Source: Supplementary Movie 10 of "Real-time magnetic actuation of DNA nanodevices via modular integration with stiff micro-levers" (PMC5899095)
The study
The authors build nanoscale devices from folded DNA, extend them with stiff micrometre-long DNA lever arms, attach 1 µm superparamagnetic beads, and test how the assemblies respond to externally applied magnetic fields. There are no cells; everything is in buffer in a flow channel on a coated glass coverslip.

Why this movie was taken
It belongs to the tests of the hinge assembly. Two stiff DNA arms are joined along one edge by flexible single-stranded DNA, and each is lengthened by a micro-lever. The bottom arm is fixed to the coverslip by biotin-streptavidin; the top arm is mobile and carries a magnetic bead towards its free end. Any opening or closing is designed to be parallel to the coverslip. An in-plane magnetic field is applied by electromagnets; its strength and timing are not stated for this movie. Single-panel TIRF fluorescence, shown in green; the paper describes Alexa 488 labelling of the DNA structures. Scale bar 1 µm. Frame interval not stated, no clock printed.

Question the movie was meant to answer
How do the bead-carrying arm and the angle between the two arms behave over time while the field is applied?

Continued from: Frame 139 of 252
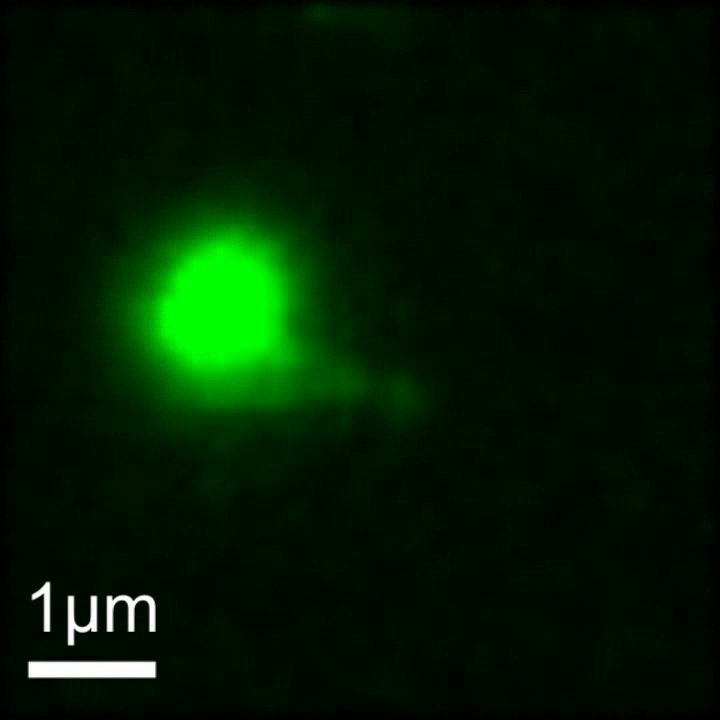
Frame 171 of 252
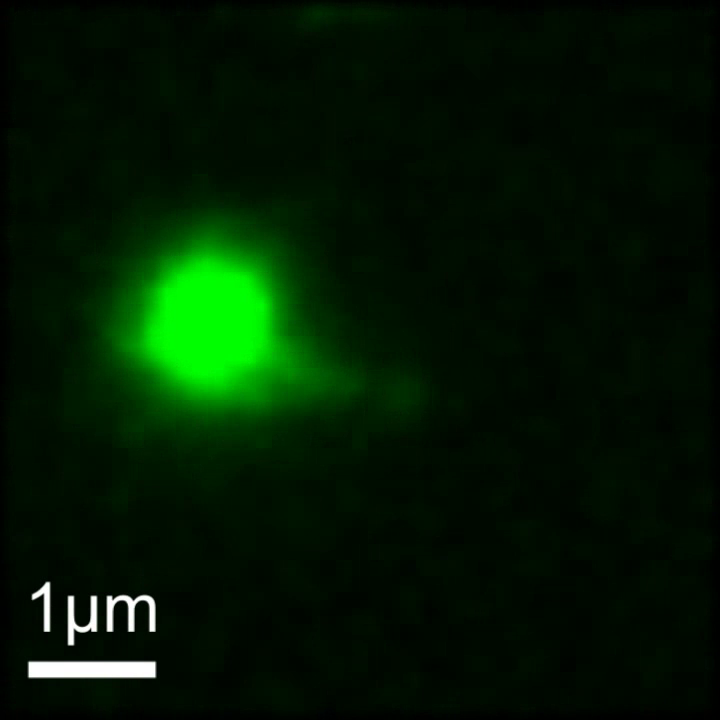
The hinge completes its second closure and settles into another closed dwell. The bead-carrying arm turns about 10° more at the start, from just under 30° to just under 20° from the anchored arm, then wavers by only a few degrees for most of the interval. The bead ends slightly backed off, near 23°, too small a change to call reopening. It stays about 1.25 µm from the joint, so bead, lever and single-stranded joint remain linked.

The arm has now come to rest twice at nearly the same angle, so this is a reproducible closed position rather than a chance point in thermal wandering. The small jitter suggests a torque pressing or holding the arm, though weak surface contact could also quiet it.

My 24° contact limit assumed that the anchored arm meets the bead at its widest; a thin arm flat on the glass could pass beneath the bead's curve. The stop may therefore be set by the field, or by DNA coating the bead. The short extension stays put.

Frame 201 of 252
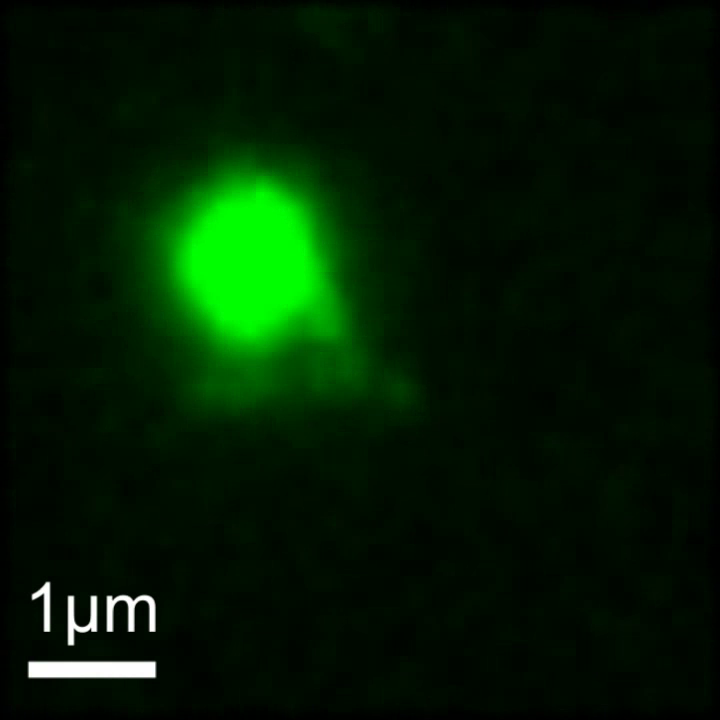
The hinge holds its second closed position for most of the interval, then reopens within the last few frames. The bead wavers by only a few degrees around 20° from the anchored arm, dips inward to about 13° for one image just before release, then swings to nearly 50°, about 0.6 µm along its arc and still about 1.25 µm from the joint. That dip shows that 20° was not a rigid stop. The anchored arm reappears beneath it, apparently intact, so this long hold was again reversible and not permanent sticking.

Release from nearly the same angle as before, after a much longer dwell, argues against a regular back-and-forth field cycle. A field held in one direction and then turned by hand fits well; thermal escape from weak surface contact is less likely after so long and quiet a hold, but not excluded.

As the hold ends, the lever comes to leave the bead on the flank away from the anchored arm, and by the end it stands at roughly 60-65°, so bead position understates this opening. The bead has probably shifted across the lever on its linkage, which means my 24° contact limit, based on a centred bead, is only approximate. The short extension has not swung with the arm.

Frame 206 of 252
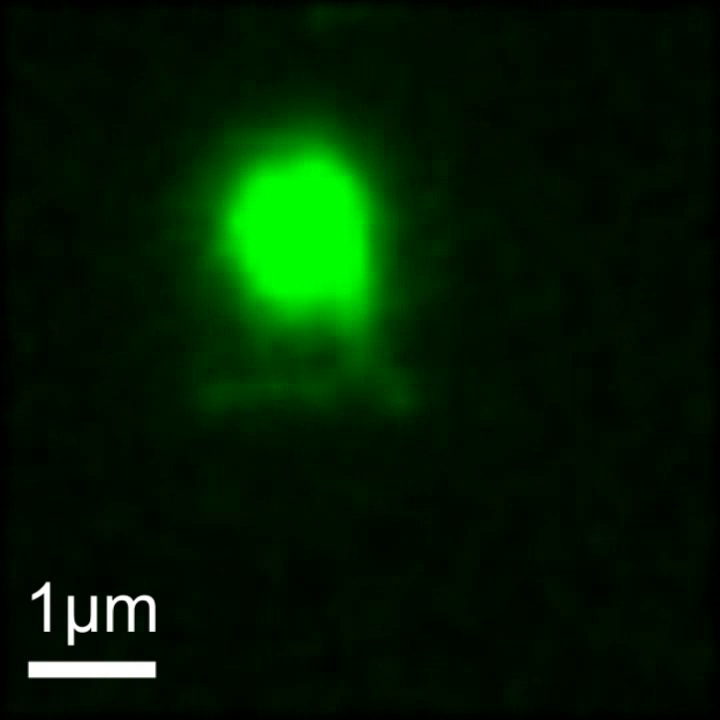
The hinge keeps reopening: the bead turns from nearly 50° to almost 70° from the anchored arm, about 0.5 µm along its arc and still about 1.3 µm from the joint. It steps about 8°, slows for a single image, then moves on in steps of about 5° without reversal. The visible lever turns by a similar amount and now stands at roughly 75-80° to the anchored arm. Bead and lever therefore move together, with the bead offset on the closed side, so the hinge itself is open somewhat wider than the bead suggests.

This stretch took about five frames in the first opening too. Such repeatability favours a torque from a changing field over thermal escape, although two runs are few. The brief slowing is too short, and comes at a different angle from before, to support a fixed sticky spot.

The anchored arm emerges as a straight, intact line, and the short extension stays put while the lever turns.

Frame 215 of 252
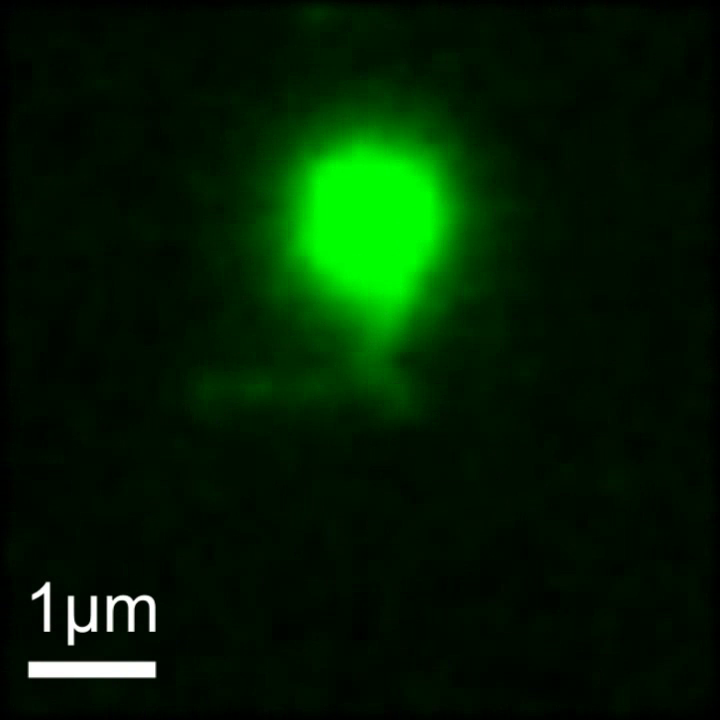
The hinge opens through a right angle again, in two bursts separated by a hold. The bead's bearing rises from just under 70° to about 80°, stays there or slips back a degree or two for several frames, then jumps to the low 90s. The bead moves about 0.6 µm along its arc, still about 1.35 µm from the joint. In the last step the lever tips from near perpendicular to leaning away from the anchored arm. Because the bead still sits toward the lever's closed side, the hinge itself is probably open to more than 100°.

The first opening crossed this range in about two frames, so the timing match I used to favour a field-driven swing does not hold here. A field changed unevenly, brief surface contact or thermal hesitation could each give this stop-and-go pattern, although the progress remains one-way overall.

The anchored arm keeps its line. The short extension now meets the lever at a clear bend, further evidence that it is not the lever's rigid tail.

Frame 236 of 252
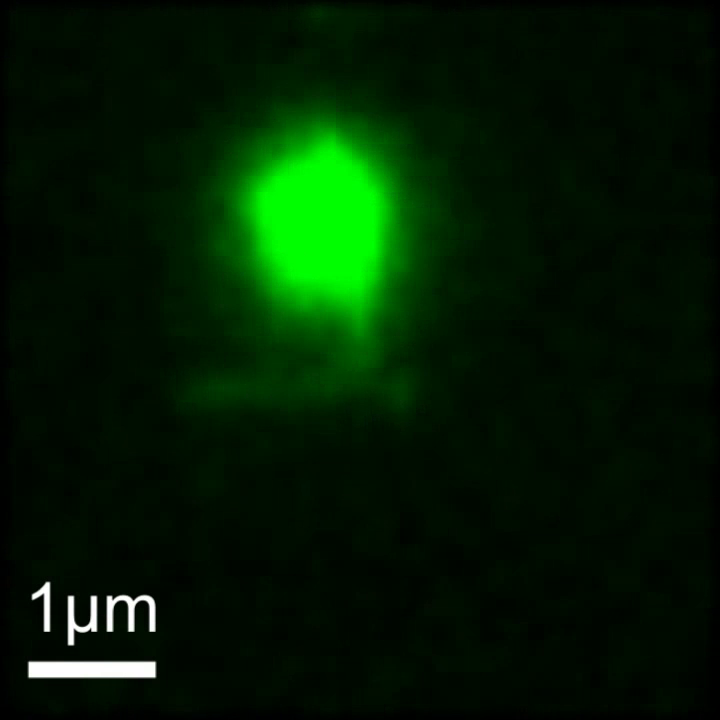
The hinge's second opening ends near a right angle, where the arm is held rather than swinging on. The bead's bearing moves out to about 104°, comes back within a few frames, and then stays at about 85-90° for some ten frames, before stepping to the mid-70s at the very end, about 0.4 µm closer to the anchored arm than it began. The lever, which leaves the bead on its outer flank, leans outward at about 110° during the excursion, at about 100° during the hold, and ends close to perpendicular. Lever and bead remain linked, and the true hinge angle is about 10-20° wider than the bead suggests. Much of the last step is the bead rocking, because the lever hardly tips with it.

The excursion and return, followed by a hold that wavers by only 2-3°, suggest a balance angle set by a torque, probably the field, rather than firm sticking. The first cycle opened to about 130° and dwelt there, but this one stops short of that, so the hinge can rest at an intermediate angle as well as at the open and closed ones. That fits a field set by hand to different directions better than a regular cycle; thermal motion under weak torque is less likely but not excluded.

The anchored arm keeps its line; its outer tip may reach 0.1 µm farther, too faint to call slippage. The short extension has not counter-swung.

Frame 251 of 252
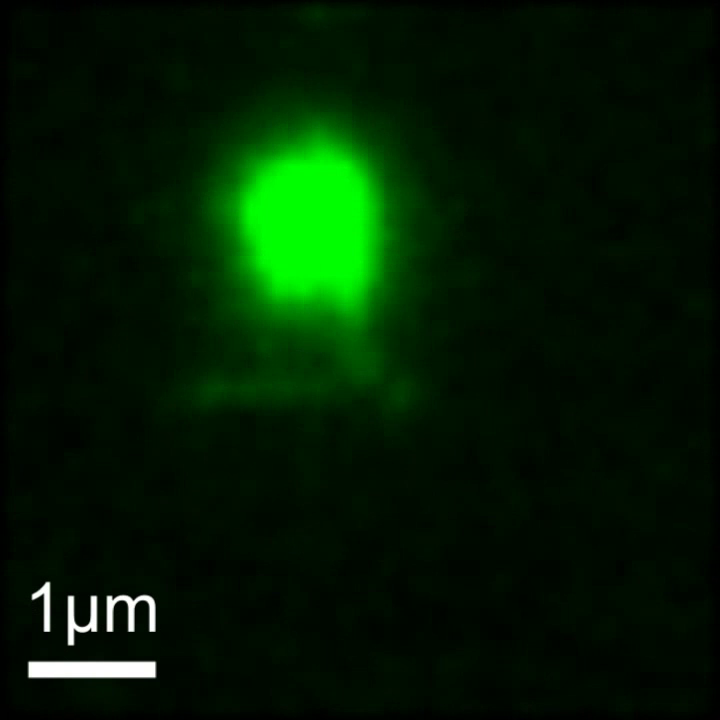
The hinge holds at an intermediate angle. Its bead wavers between roughly 72° and 81° from the anchored arm for most of the interval, makes one brief excursion to the low 80s, then returns to the low 70s, a last swing of about 0.3 µm. The lever stays near perpendicular for most of this time, leaving the bead on its outer flank, so the hinge itself is held close to a right angle, and the small step inward before it did not become a third closure.

In the last swing the lever tips inward with the bead by 10° or more, so that movement is a real turn of the hinge and not only the bead rocking on its linkage. Wavering with return suggests a holding torque, probably from the field; loose surface contact or thermal motion could look similar.

The anchored arm and short extension keep their places. Across the movie, the joint has survived two full closures and reopenings and has been held closed near 20°, open near 130° and at intermediate angles, with the closed position the most closely repeated. Without the field's timing, the field remains the likely rather than the proven cause.

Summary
The device is a hinge made of two stiff folded-DNA arms joined by flexible single-stranded DNA. One arm is fixed to the glass; the other is lengthened by a micro-lever and carries a magnetic bead that can turn it in a field. Times are frame numbers, and angles are the bead's bearing from the anchored arm. The hinge starts near 100° and closes to about 20°, where it is held (frames 17-35). It reopens through 90° (frame 46), pauses near 120° and is held at about 130° (frames 62-90, with one dip to just above 120°). It closes again by way of quiet holds near 68° and 61° (frames 104-128) to a second, longer closed hold near 20° (frames 140-196). It then reopens (frames 197-206), pauses near 80°, touches about 104° and ends in intermediate holds near 86° and then 77°. The bead stays about 1.2-1.4 µm from the joint and the anchored arm keeps its line, so joint, bead link and surface attachment survived two closures and reopenings.

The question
Largely answered for behaviour, not for cause. The arm pivots about a fixed joint in both directions, and rests closed, open or between, wavering by only about 1-5° in each hold. The holds differ in length and there is no regular cycle. This fits the authors' description of the recording as showing that the hinge can be held open, closed and at an intermediate angle. The movie itself shows no field direction or timing and has no field-off control. Outside evidence favours the field: in another recording of what appears to be this hinge, a field turned by hand swings the arm between about 15-20° and beyond 150°, and a second hinge opens and closes repeatedly with a programmed field. A review of this lever system reports angular control to about ±8° [PMC9494703]. Brief surface contact may add to some pauses. About every sixth frame repeats the one before, so one-frame pauses mean little, and bead bearing misstates the lever's angle by about 10-20°.

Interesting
The bead changes sides on its lever. Up to about frame 114, at bearings below about 90°, the lever leans roughly 10-15° further inward than the bead; after the second closed hold (frames 201-250) it leans about 10° or more further outward at the same bead bearing. The linkage therefore yields, and some field torque may turn the bead without the hinge. Fairly sure of the shift, less of its size, because the bead's glow blurs the lever. Label bead and lever in different colours and vary the number of linkages.

The closed stop near 20° repeats, and the hinge turned by hand also turns back near there, so this hinge's geometry or its bead probably contributes. It is not rigid, as the arm dips to about 13° in frame 195, and not general, as another hinge closes until its bead lies over the anchored arm. Use smaller beads, rotate the field's axis and compare jitter with the field off.

A short extension beyond the joint stays put while the lever turns. It could be an overhang of the anchored arm or a separately bound structure. Fairly sure it does not turn with the lever, unsure of its identity. Label each arm separately and image many hinges at higher resolution.

